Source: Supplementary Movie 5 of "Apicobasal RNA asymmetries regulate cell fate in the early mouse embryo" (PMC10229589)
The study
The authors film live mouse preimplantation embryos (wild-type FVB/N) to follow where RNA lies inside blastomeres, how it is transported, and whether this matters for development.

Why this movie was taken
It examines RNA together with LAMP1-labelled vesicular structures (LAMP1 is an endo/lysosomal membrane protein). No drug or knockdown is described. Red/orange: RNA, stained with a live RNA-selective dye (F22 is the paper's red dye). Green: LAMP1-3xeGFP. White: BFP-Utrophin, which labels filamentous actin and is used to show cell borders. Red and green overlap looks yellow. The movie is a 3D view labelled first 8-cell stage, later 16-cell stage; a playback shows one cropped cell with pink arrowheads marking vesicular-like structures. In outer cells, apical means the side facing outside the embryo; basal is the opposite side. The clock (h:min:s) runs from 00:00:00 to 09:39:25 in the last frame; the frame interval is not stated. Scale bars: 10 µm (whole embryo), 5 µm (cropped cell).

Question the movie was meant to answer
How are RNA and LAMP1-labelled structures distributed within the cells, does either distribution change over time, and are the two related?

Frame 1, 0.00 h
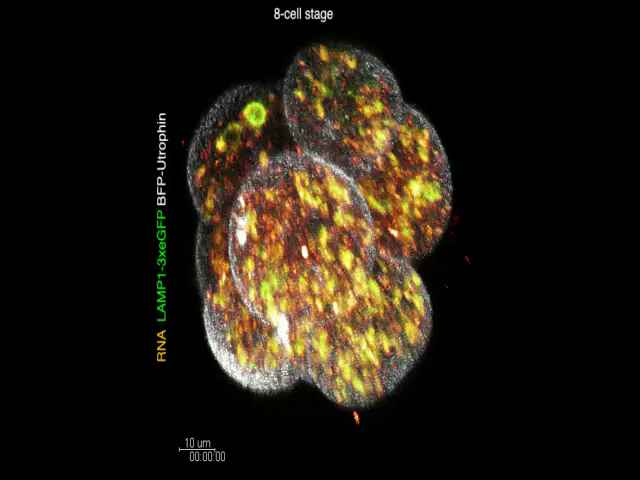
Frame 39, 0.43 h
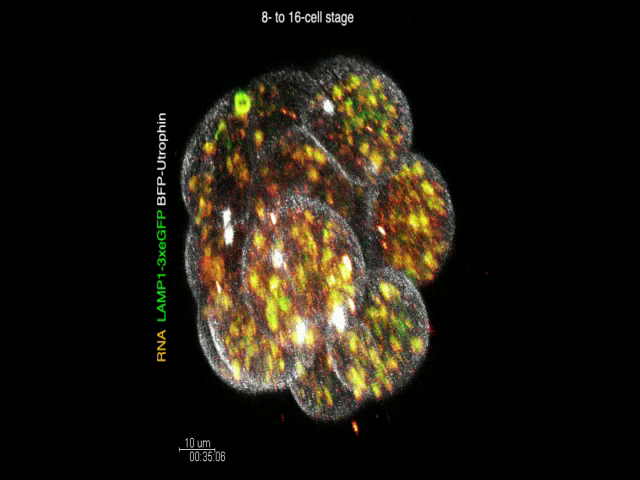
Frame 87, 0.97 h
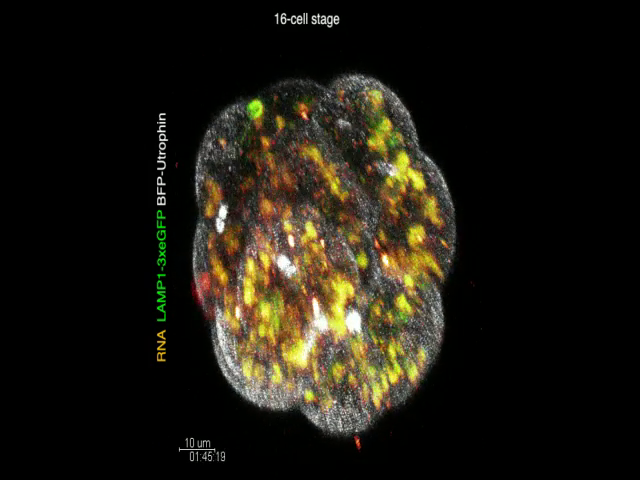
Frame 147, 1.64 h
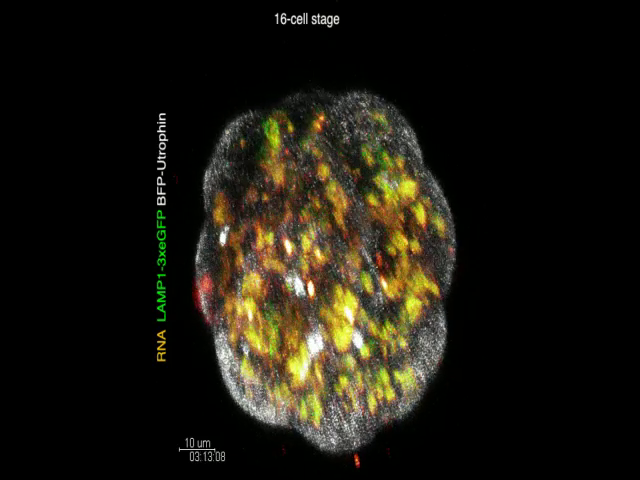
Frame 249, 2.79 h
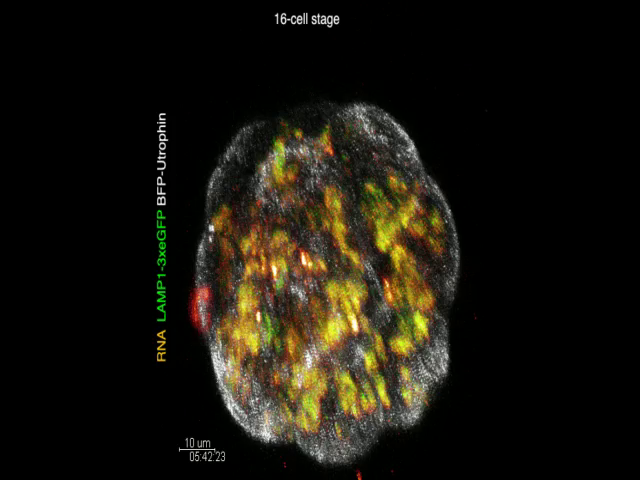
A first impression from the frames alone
The densest RNA-LAMP1 clusters first assemble beside persistent post-division actin foci. Seen: from about 44 min to 2.5 h on the clock, small mixed patches near two bright Utrophin foci give way to some of the largest RNA-LAMP1 clusters in view. These abut the foci or the actin streak running from one of them. When the foci fade, the clusters stay and thicken. Established: in mouse preimplantation embryos, persistent interphase cytokinetic bridges are reported to organise microtubules without centrosomes. Inference: bridge remnants may seed the gathering of lysosomes and RNA, so division geometry would help set where they collect before any apical-basal bias. The notes treat foci and clusters separately. Overlap in the 3D projection is the main weakness.

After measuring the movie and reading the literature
RNA-lysosome clusters beside leftover actin spots: chance not excluded
In one mouse embryo entering the 16-cell stage, RNA-lysosome clusters appear beside four of seven bright actin spots and are absent beside three, which is not clearly more than chance in a flat view, so the idea that division sites gather these clusters is not supported.

The tests that would settle this, 3D distances, a bridge marker and ablation, cannot be run on the published movie. What follows is one embryo in a flat view.

As mouse blastomeres leave the 8-to-16 division, small patches holding RNA and LAMP1 become fewer and larger. The first reader saw some of the largest beside bright Utrophin foci and proposed that bridge remnants seed them.

Part of the sight is real: 4 of 7 tracked foci have a surround above 1.5x the embryo mean, and 3 of 7 do not. The best case is the right focus, B, which follows a closing furrow. Its surround goes from 0.95-1.05x to 1.7-2.1x within one or two time points, and large clusters stay 2-4 µm away as it shrinks. 

The rule is weak. The left focus is already in frame 1, labelled 8-cell, with rich surroundings before division was seen. Of the five foci that appear during or after division, 3 of 5 are enriched and 2 of 5 bare. The ten largest clusters are no nearer to foci than chance at 6 of 6 times. Pooled ring signal beats random positions in 1 of 12 tests (frame 95, p = 0.026, uncorrected), and in none after matching distance from the embryo edge (lowest 0.056); at frame 47, when assembly should begin, it is 0.70x for appearing foci. Low power means a weak effect remains possible.

In the cropped replay, one cell forms clusters while the focus overlying it in the whole view is absent. I infer, but have not shown, that the two lie at different depths. Coarsening is embryo-wide: patches fall from 51 to 31 with little change in total area.

Movie 2 has microtubule rods resembling bridges and RNA, but no LAMP1. None of 4 rods is significantly RNA-rich; two lean rich, two do not. The other four opened movies cannot test it.

The source paper already reports cluster growth, gathering near cell-cell junctions and joint basal movement with LAMP1. Fig. 3a shows this embryo with foci unannotated; Fig. 3b shows early basal LAMP1. Supplementary Figs 2 and 3 add no bridge link, and bright white spots are present even at the 2- and 4-cell stages.

Verdict: adjacency is seen at some foci; "densest clusters first assemble beside foci" is not shown, and seeding is untested and unsupported. Local recruitment at B stays possible, at about 7%.

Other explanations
1. Bridge remnants seed clusters (reader's inference). About 6%. For: B's timing, 3 of 5 appearing foci enriched, frame 95 p = 0.026 unadjusted. Against: D and F of those 5 bare; A's surround rich beforehand; no enrichment at frame 47; 0 of 4 Movie 2 rods significant. Cause untested.
2. Shared contact-side location without any bridge role. About 30% as a part of the best explanation, about 10% as sufficient alone. For: Fig. 3b and the text on cell-cell junctions. Against: matching distance from the 2D embryo edge only slightly changed the p values; true depth is not available.
3. Post-mitotic regathering on new interphase microtubules near the midzone, with no seeding by the remnant. About 9%. Fits B's timing; no microtubule channel here.
4. Bleed-through or saturation making false yellow. Under 3%: D, E, F are low beside bright Utrophin.
Separate identity question: A and E exist at frame 1, so they may be older bridges or other actin structures. Supplementary Fig. 3a also shows bright white spots at the 2- and 4-cell stages, some tinted by RNA dye and one with a tail outside the cell, so bright spots need not be bridges.

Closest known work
Nearest opened: PMC10229589 (the source). Same embryo, same growth of RNA clusters and movement with LAMP1; it does not relate clusters to actin foci or bridges. Left as new: only the unproven local link at one focus, B. 
PMC10654508 (opened in passages): mouse oocyte meiotic midbodies are translation-competent, and somatic midbodies/remnants are described as holding transcripts; differs in being material inside the midbody, not cytoplasmic RNA-lysosome clusters beside it. 
PMC10390626 (abstract start only, not opened): vesicles carry ALIX and ESCRT-III to the intercellular bridge; different cargo and cells. 
PMC8933627 (abstract only, not opened): centrosome moves to the bridge with Rab11 in zebrafish and human cells. 
The idea that interphase bridges organise microtubules in mouse embryos is recalled from Zenker et al. 2017; my searches did not find it, so it stays an unchecked lead. Nine searches found no paper linking bridges to RNA-LAMP1 clusters; that is a limited search.

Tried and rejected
Ring signal per focus: 4 of 7 high, 3 of 7 low, so no general rule. Top-ten cluster distances against random foci: null at 6 of 6 times. Pooled ring test at six times, all foci and appearing foci: 1 of 12 below 0.05 (0.026, frame 95), 0 of 12 when matched for 2D distance from the embryo edge (lowest 0.056); not corrected for multiple tests. Pasted-cluster control: responds in 4 of 4, modest sensitivity. B's rise against all positions: rare (2.3%) but chosen by eye. Movie 2, four rods against shifted and rotated copies over six times: left 0.3-1.0x, right 0.6-1.1x, lower 1.3-1.8x (p 0.07-0.24), centre 1.0-1.7x (p 0.09-0.43); none below 0.05 (earlier rough version). Movies 1, 8, 9, 10 viewed but cannot test it. Not runnable: depth, bridge marker, ablation. Colour unmixing is approximate because RNA is drawn in orange and can enter the green display channel.

